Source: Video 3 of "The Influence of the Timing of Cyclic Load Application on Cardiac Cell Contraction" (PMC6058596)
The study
The authors built a device that cyclically stretches cultured neonatal rat cardiomyocytes while pacing them electrically, with a controlled delay between the two stimuli, and test how stretch timing affects beating.

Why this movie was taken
It records substrate motion under a cardiac cell after 20 min of continuous cyclic stretch, each stretch starting 60 ms after the electrical stimulus. Pacing and stretch are both at 1 Hz, at 25°C; the stretch is about 4%, with a trapezoid profile 160 ms wide. The bright spots are 0.2 µm dark red fluorescent beads embedded in a soft polyacrylamide gel on a stretchable PDMS chamber; the cell itself is not labelled. Bead displacement reports deformation of the gel. Spinning disc confocal, 40x objective; at this magnification focus is lost while the chamber is stretched. The printed clock runs from 0.60 to 3.69 s, about 30 ms per frame. A scale bar is drawn; its length is not known here.

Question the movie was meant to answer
When do the beads move, and how does the timing of cell contraction relate to the electrical stimulus and the stretch?

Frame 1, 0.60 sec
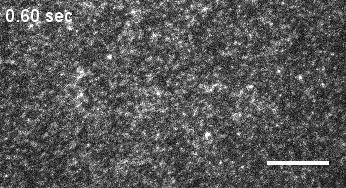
A neonatal rat cardiomyocyte, unlabelled and so invisible here, is attached to a soft polyacrylamide gel and reports its force only through the beads beneath it. In such cells a pacing pulse fires an action potential, calcium enters through L-type channels and triggers release from the sarcoplasmic reticulum, and sarcomeres shorten once calcium binds troponin. Focal adhesions pass that pull to the gel, which should be drawn inward under the cell and spring back as calcium is pumped away; at 25°C these steps run slower than at body temperature.

The experiment adds a second input: a roughly 4% stretch beginning 60 ms after each pulse, probably while tension is rising. Stretch can change filament overlap and calcium sensitivity, and may open mechanosensitive channels, so 20 minutes of it could alter when, or whether, the cell beats with the pulse.

At 0.60 s most beads are blurred and only a few bright ones stand out, so the gel is out of the focal plane. As focus is lost during stretch, the chamber is probably stretched or still returning from a stretch. One frame gives no displacement: whether the cell is relaxed or already pulling cannot be told, nor where this moment falls relative to the pulse.

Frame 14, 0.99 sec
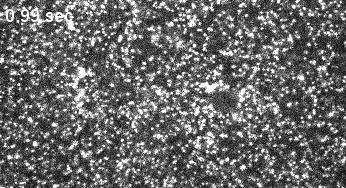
The cell makes a complete late contraction here and then relaxes, while the chamber is already unloaded or nearly so. Beads beneath its two presumed ends move toward each other from about 0.63 s, when the gel is still returning to focus, and are closest at 0.75-0.78 s. They part again quickly and are almost back by 0.96 s. At the peak the gel between the ends is shortened by about 3%. Beads beside the cell and far from it hardly move, and the inward motion from opposite ends is what sarcomeres shortening between two sets of adhesions produce; recoil of the whole gel would instead shift or strain the field evenly.

One end is drawn in further than the other, so its adhesions may hold a larger share of the force or sit on more compliant gel.

The fall over about 0.15 s is probably calcium returning to the sarcoplasmic reticulum and cross-bridges detaching. Neither the pulse nor the start of the stretch is visible yet, so it cannot be told which stimulus, if any, fired this beat. At 0.99 s the cell is relaxed and the beads give a resting reference.

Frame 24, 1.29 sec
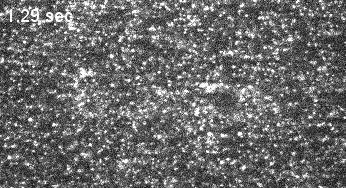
The cell rests through most of this interval and then begins to contract just as the next stretch starts. From 0.99 to 1.26 s the beads under its two ends hold their spacing, so there is no measurable pull, as expected in diastole with calcium low.

At 1.29 s beads across the whole field smear along one axis, the same axis along which the cell pulls, so the chamber has just begun to move. In that frame the beads under both ends have also come inward, by about a sixth of the earlier peak. Chamber stretch would move them apart, so this is probably the first force of a new beat.

If this is stretch onset, the pulse fell near 1.2 s and contraction is detectable within about 60 ms of it, as excitation-contraction coupling allows. The previous stretch and pulse would have come about 1 s earlier, near 0.3 and 0.2 s. The pull that was growing from about 0.63 s and peaked at 0.78 s therefore began some 0.4 s after its pulse. That is too late for an ordinary paced beat, so it was probably an extra contraction.

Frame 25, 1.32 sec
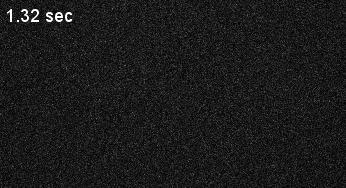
The cell is now being lengthened with the chamber just as its own contraction gets under way. Within one 30 ms frame every bead vanishes, under the cell and far from it alike. That is too fast and too uniform for a cell's pull on soft gel, and a confocal loses beads altogether once the gel leaves the focal plane. The smear at 1.29 s therefore looks like the start of this stretch, though a lost exposure cannot be ruled out from one frame.

This supports a pulse near 1.2 s. The cell would then be roughly 0.1 s past its pulse, with calcium probably rising and more cross-bridges forming after the slight inward pull seen at 1.29 s. The stretch would meet sarcomeres that have only begun to generate force. The rest of the upstroke, and any response to the stretch, cannot be seen here.

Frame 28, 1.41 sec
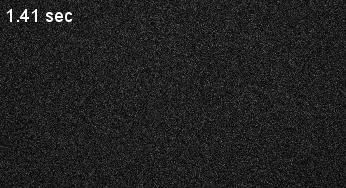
The cell is probably still held lengthened while its own contraction builds, but no part of that contraction can be read here. No bead reappears anywhere between 1.32 and 1.41 s. This makes the single lost exposure I allowed for unlikely and supports a sustained stretch that keeps the gel out of focus. The faint overall brightening at 1.41 s resolves no beads, so it does not show that the chamber is unloading.

With a pulse near 1.2 s, the cell would now be about 0.2 s into its beat. In cardiomyocytes at this stage, calcium is usually high and cross-bridges are cycling. The stretch would then be loading sarcomeres that are already pulling, which can raise force through filament overlap and calcium sensitivity, though quick stretch can also detach cross-bridges. Which effect dominates in this cell is unknown. A 160 ms stretch begun near 1.29 s should end around 1.45 s, so any traction remaining when the beads refocus would be the next evidence of contraction.

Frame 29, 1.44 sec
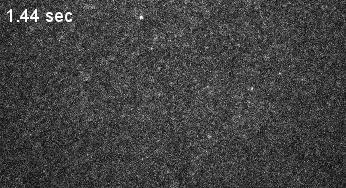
The chamber is probably beginning to let the cell shorten again, and the cell itself appears to be near the height of its beat. A few bright beads emerge from the noise in widely separated places, and the whole field brightens within one frame. This points to the gel as a whole moving back toward focus. The timing, about 0.15 s after the presumed stretch onset at 1.29 s, fits the end of a 160 ms stretch.

The blurred bead groups beneath the cell's two ends can just be matched to their resting pattern, and they already lie inward of it, by roughly as much as at the 0.78 s peak. The size is uncertain while so few beads are sharp. With a pulse near 1.2 s, calcium is probably still elevated and cross-bridges attached, so the cell seems to have completed its upstroke during the stretch and to be pulling on a substrate that is now being released.

If cycles repeat at 1 Hz, the beads at 0.60 s were in a slow refocusing phase after the stretch, which places the 0.78 s contraction well after the main stretch.

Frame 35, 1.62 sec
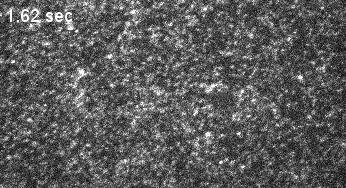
The cell relaxes from the beat that the stretch had hidden, while the chamber finishes unloading it. Beads beneath its two ends are still drawn well inward at 1.50 s, by nearly the full amount of the 0.78 s contraction, and move apart steadily to about a fifth of that by 1.62 s. This local parting is superimposed on a small shift of all beads in one direction, strongest between 1.44 and 1.50 s, which is the substrate recoiling as a whole.

The pull that was just starting at 1.29 s thus grew during the stretch and is ending about 0.4 s after the presumed pulse. That is the course of an ordinary paced beat, so the cell was probably captured by this pulse and contracted through the stretch. As it lets go, calcium is probably returning to the sarcoplasmic reticulum and cross-bridges are detaching. Blur makes the sizes approximate.

The beads refocus more slowly than they were lost, and the blurred pattern at 1.62 s resembles that at 0.60 s, supporting the 1 Hz cycle. The 0.78 s contraction would then have followed its own paced beat.

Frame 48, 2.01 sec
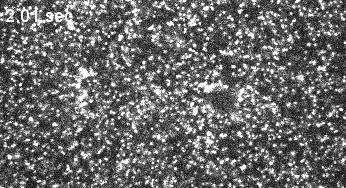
The cell contracts a second time in the same cycle, long after its paced beat has ended. From 1.68 to 1.77 s the beads under its two ends sit at their resting spacing, so tension from the paced beat is gone. They start inward at 1.80 s, are closest at 1.95-1.98 s with the gel between them about 3.5% shorter, and have just begun to part at 2.01 s. Both ends move in together, one further than the other, and beads beside the cell spread slightly sideways. This is the same pattern as at 0.78 s.

The gel is in focus and not under stretch, so this beat is read more directly than the paced one. It starts near 0.55-0.6 s after the presumed pulse. The full relaxation in between means it is a new activation, not the tail of the first. Calcium was probably released again, through a spontaneous action potential, an afterdepolarisation or release from an overloaded sarcoplasmic reticulum.

This extra peak comes about 1.2 s after the one at 0.78 s, while stretch onset is expected to recur about every second. The extra beat is therefore not tightly locked to the device, which argues against chamber recoil.

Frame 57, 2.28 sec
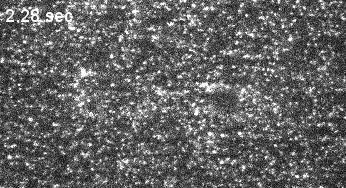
The cell relaxes from its extra beat, rests briefly, and begins its next paced beat as the stretch arrives. The beads under both ends spring back from 2.01 s and reach resting spacing by about 2.16 s, so calcium has probably been cleared and most cross-bridges have detached. Slow drift of the whole gel in one direction hides this if a single cluster is followed, but the distance between the two ends shows it plainly. From 2.16 to 2.22 s the cell is in diastole, for less than a tenth of a second.

The ends come very slightly inward at 2.25 s, while beads are still sharp, and by about a fifth of a full beat at 2.28 s, when beads smear across the whole gel. The smear marks stretch onset, 0.99 s after the one at 1.29 s, and puts the pulse near 2.2 s. Contraction thus starts within about 60 ms of the presumed pulse and at or just before the stretch, so the pulse is a likelier trigger than the stretch.

The extra beat ended only about 0.1 s before this pulse, yet the cell could respond to it.

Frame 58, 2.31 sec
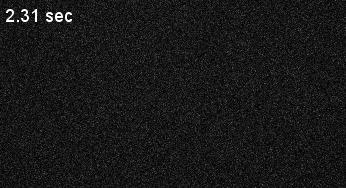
The chamber now stretches the cell again, about 0.1 s after its presumed pulse, when calcium is probably rising and cross-bridges are forming. Every bead recognisable at 2.28 s is gone at 2.31 s, both near the central region and far from it. That fits the whole gel leaving focus, not one cell's traction.

The loss comes 0.99 s after the same loss at 1.32 s, and a smear came one frame before it both times. This matches the 1 Hz drive to within a frame and makes a chance lost exposure very unlikely. The slight inward pull of the cell's ends was also present in both smeared frames, so the start of its beat recurs with the drive, as it should if each pulse captures the cell.

Only the first step of the upstroke has been seen; the rest is hidden at the phase where stretch may affect it most. Captured or not, the cell beats more than once per pulse, because an extra contraction came between these two stretches.

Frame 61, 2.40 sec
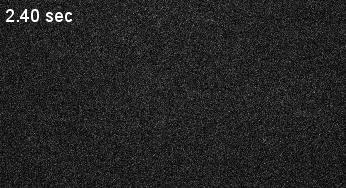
The chamber probably holds the cell at full length and then starts to release it, while the cell, about 0.2 s past its presumed pulse, is likely building or near peak force. No bead is resolved from 2.31 to 2.40 s, so neither the contraction nor its response to stretch can be measured. The gel's background is darkest at 2.34-2.37 s, then brightens everywhere at 2.40 s. This fits the plateau of the trapezoid with the gel farthest from focus, followed by its return, as defocused bead light reaches the detector before single beads can be resolved.

The same brightening came at 1.41 s, one frame before beads reappeared, so it now looks more like the start of unloading than I allowed then. If so, release begins while calcium is probably still high. In cardiac muscle, shortening during active force can detach cross-bridges and hasten relaxation; whether that happens here is unknown.

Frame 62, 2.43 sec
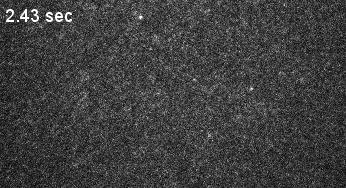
The chamber is now letting the cell shorten back, on the schedule of the last cycle, while the cell, a little over 0.2 s past its presumed pulse, is still pulling hard. A few bright beads, widely spaced across the gel, emerge from the noise at 2.43 s, and the background brightens everywhere. This supports reading the 2.40 s brightening as the start of unloading. The same stage came at 1.44 s, again 0.99 s earlier, so the mechanical load on this cell repeats closely from beat to beat.

The blurred bead pattern beneath the cell's ends already lies inward of rest, by close to a full beat. The cell, which had just begun to pull at 2.28 s, has therefore built its force during the stretch, as it did one cycle earlier. Calcium is probably still high enough to keep cross-bridges cycling as the external load falls. The size of this pull is approximate, because the first sharp beads may lie at a different depth from the surface the cell grips and most others are still blurred.

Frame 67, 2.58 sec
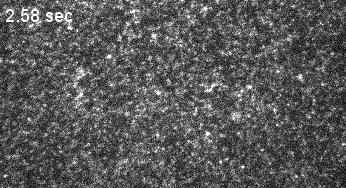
The cell relaxes from its paced beat while the chamber takes the last of the stretch off it. The beads beneath its two ends are still drawn inward at 2.46-2.49 s and part steadily, to about a fifth of a full contraction by 2.58 s, roughly 0.4 s after the presumed pulse. Calcium is probably falling and cross-bridges are detaching. The same decline ran from 1.50 to 1.62 s, so the paced beat has kept its timing from one cycle to the next.

The few early beads also drift together until about 2.49 s, which fits whole-gel recoil. Two of them fade by 2.52-2.55 s, just as the denser population sharpens, so they probably lie at a different depth and say little about traction.

The gel brightens at 2.49 s, dims, then brightens again, so it may overshoot in depth before settling. The blur makes the size of the pull approximate, but the beads part in the direction opposite to contraction along the cell's own axis, which focus alone would not produce.

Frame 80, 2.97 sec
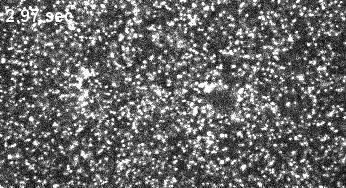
The cell again rests after its paced beat and then fires an extra one. Between 2.64 and 2.79 s the beads under its ends hold their resting spacing. A jump and oblique smear of the whole gel at 2.73-2.76 s is residual chamber motion or focus settling. The ends start inward by 2.82-2.85 s and by 2.97 s have shortened the gel between them by nearly 4%. Both ends move in, one further than the other, and distant beads stay nearly still.

The contraction begins about 0.6 s after the presumed pulse, slightly later in the cycle than the extra beat that began at 1.80 s, and it is already somewhat larger. A beat that recurs each cycle but wanders in timing suggests activation generated within the cell, loosely coupled to the pulse or stretch. The paced beat before it had fully relaxed, so a new rise of calcium is probably driving this one. The movie cannot say whether an action potential came first or the sarcoplasmic reticulum released calcium on its own.

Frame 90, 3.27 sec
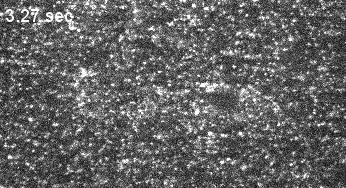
The cell peaks and relaxes from its extra beat, then starts the next paced one. The beads under its ends are closest at 3.00-3.03 s, with the gel between them about 4% shorter, comparable with the stretch the chamber applies. They part quickly from 3.06 s and are almost at rest by 3.18-3.21 s, probably as calcium is pumped away and cross-bridges detach. From its start near 2.83 s the beat lasts about 0.35 s, with a rise of nearly 0.2 s and a similar fall.

At 3.27 s beads smear across the whole gel, 0.99 s after the same sign at 2.28 s, placing the pulse near 3.2 s. The ends have again moved inward by about a fifth of a full beat, so the paced contraction is starting with the stretch despite the short rest before it.

The extra peaks at 0.78, 1.98 and 3.00 s are 1.2 and 1.0 s apart, while stretch recurs every 0.99 s. The cell therefore contracts twice per cycle, once with the drive and once on a less regular schedule of its own.

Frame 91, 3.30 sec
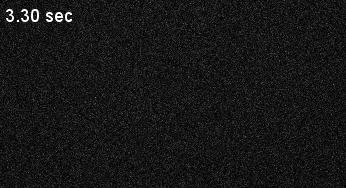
The chamber stretches the cell again, catching it at the start of a beat and soon after it let go of the previous one. Every bead still recognisable at 3.27 s is lost at 3.30 s across the whole gel, 0.99 s after the same loss at 2.31 s. This third repeat confirms the device's rhythm.

The inward pull in the smeared frame also came for the third time, so the paced beat keeps its place in the cycle. If the pulse was near 3.2 s, calcium is now probably rising and cross-bridges are being lengthened as they form. The membrane had evidently recovered from the extra beat, because contraction restarted within about 0.1 s of its end.

The short rest may still matter: with little diastole, the sarcoplasmic reticulum has less time to refill and its release channels to recover, which could change the size of this beat. The blackout hides its upstroke.

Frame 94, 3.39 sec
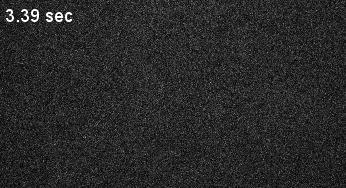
The chamber holds the cell stretched and then probably begins to release it, while the cell's pull is hidden. The gel is darkest at 3.33-3.36 s and brightens everywhere at 3.39 s without resolving a bead, 0.99 s after the same change at 2.40 s. Release thus seems to start about 0.12 s after the first smear at 3.27 s, as expected if the 160 ms trapezoid includes its ramps.

The contraction that had begun by 3.27 s is probably near its height now, about 0.2 s after the presumed pulse, with calcium high and cross-bridges losing their external load. In the two earlier cycles the cell was still drawn inward when beads returned, and the spacing of its ends on refocusing will show whether this beat did the same. Force during the stretch itself cannot be read.

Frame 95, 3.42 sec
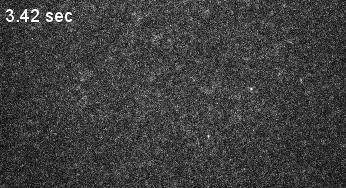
The chamber is shortening the cell again, a little over 0.2 s after its presumed pulse, and the cell is still contracting against the falling load. A few sharp beads and faint, still blurred bead groups return in widely separated places between 3.39 and 3.42 s, as expected for the whole gel moving toward focus. The same stage came at 1.44 and 2.43 s, so the external load stays regular to within a frame.

The blurred pattern beneath the cell's ends is drawn inward by close to a full beat, as it was at the same stage in both earlier cycles. The pulse near 3.2 s therefore probably captured the cell, with calcium high and cross-bridges cycling. The extra beat before it had ended too recently to leave this pull behind, because spacing was back at rest by about 3.21 s. The amplitude is approximate while most beads are blurred.

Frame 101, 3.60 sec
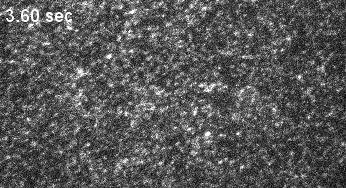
The cell relaxes from its third paced beat while the chamber finishes returning to its shorter length. The beads beneath its ends are about half-way back by 3.48 s, still clearly inward at 3.51 s, and at resting spacing by 3.57-3.60 s, roughly 0.4 s after the presumed pulse. Calcium is probably being cleared and cross-bridges detaching, with the same local parting of the two ends seen at 1.50-1.62 and 2.46-2.58 s. Relaxation may be slightly earlier than in the first of those cycles, but blur limits that comparison.

The early beads drift slightly together until about 3.51 s, as in whole-gel recoil. Sharpness then stays nearly level from 3.54 to 3.60 s, so the gel pauses just outside focus while its depth settles.

This beat followed the extra one at 3.00 s after only a brief rest, yet it ends on the usual schedule. The paced rhythm is therefore preserved even with a second contraction inserted in each cycle.

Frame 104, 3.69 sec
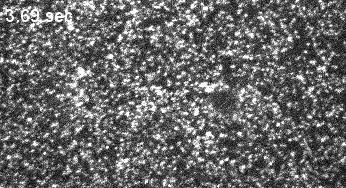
The cell is at rest as the chamber brings the gel almost fully back into focus. Beads sharpen across the whole field from 3.63 s, and the spacing between those under the cell's two ends stays at its resting value through 3.69 s, about 0.5 s past the presumed pulse. All beads drift together meanwhile, which is whole-gel settling. Tension from the paced beat is gone, so calcium has probably returned to the sarcoplasmic reticulum. The small central patch that stays dark may be poor in beads or lie out of plane, and does not mark the cell.

The movie ends before a third full interval can be followed. The two previous extra beats began about 0.5-0.55 s after stretch onset, which would put the next near 3.8 s. Every stretch seen is accompanied by a contraction that begins with it and ends within about 0.4 s of the presumed pulse, and both complete intervals between stretches contain one more. After 20 minutes of stretch the cell therefore beats about twice per pulse, though the cause of the extra activation is not shown.

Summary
A cardiomyocyte turns a pacing pulse into an action potential, calcium release and cross-bridge force, which its adhesions pass to the gel. The chamber imposes a second, external load. That load repeats every 0.99 s: beads smear at 1.29, 2.28 and 3.27 s, vanish one frame later, begin returning at 1.44, 2.43 and 3.42 s, and are mostly sharp about 0.3 s after that. If each stretch follows its pulse by 60 ms, the pulses fell near 1.2, 2.2 and 3.2 s.

The cell contracts twice in each complete cycle. One beat starts with the stretch: beads under the cell's two ends are already slightly inward at 1.29, 2.28 and 3.27 s, still strongly inward when the gel refocuses, and back at rest about 0.4 s after the presumed pulse. A second beat follows between stretches, rising from about 1.80 and 2.83 s, peaking at 1.98 and 3.00 s, and relaxed by about 2.16 and 3.2 s; an earlier one peaks at 0.78 s. These beats shorten the gel between the ends by 3-4%. The two ends converge while distant beads stay nearly still, which identifies cell traction and excludes simple chamber recoil.

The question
The movie answers most of it. Beads move for two reasons: the chamber displaces and defocuses the whole gel at each stretch, and the cell draws its two ends together once with each stretch and once more between stretches. The first beat is detectable within about 60 ms of the presumed pulse and at or just before stretch onset, so the pulse probably triggers it. The extra beat begins about 0.55-0.6 s after the pulse in the two complete cycles, when the gel is in focus and unstretched.

After only 1 minute of the same stretch, the companion movie of the same field shows one full beat per stretch, starting one frame before the smear, and nearly still beads between stretches apart from two very faint movements in one interval. The extra beats therefore appeared between 1 and 20 minutes. The pulse itself is not marked, the peak of the paced beat is hidden by focus loss, and a recording without stretch for the same 20 minutes is not available here, so it is not proved that stretch caused the change.

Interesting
1. The extra beat may arise from spontaneous firing, an afterdepolarisation or calcium release from an overloaded sarcoplasmic reticulum. It follows full relaxation, so it is a new activation. I am confident that it is real and unsure of its trigger. Voltage and calcium imaging with a recorded pulse would show which comes first, and ryanodine would test reticulum release.

2. Extra peaks are 1.20 and 1.02 s apart against a 0.99 s drive, so their timing wanders. In other experiments, oscillating gel deformation entrains neonatal cardiac cells over about 15 min and the new rate persists about an hour (PMC5797104), so slow mechanical adaptation is a plausible guess. In murine cultures, beat rate rises transiently both on stretch and on release; blebbistatin attenuates the response to stretch and streptomycin does not affect it (PMC9541716). Longer recordings, stretch at other delays, and pacing alone for 20 minutes would test this.

3. One end is drawn in about one and a half times as far as the other in every beat. Adhesions may be unequal, or the gel or cell outline asymmetric. Confidence in the asymmetry is high, in its cause low. Labelled membrane and vinculin, with traction maps referenced to the gel after cell removal, would show which.

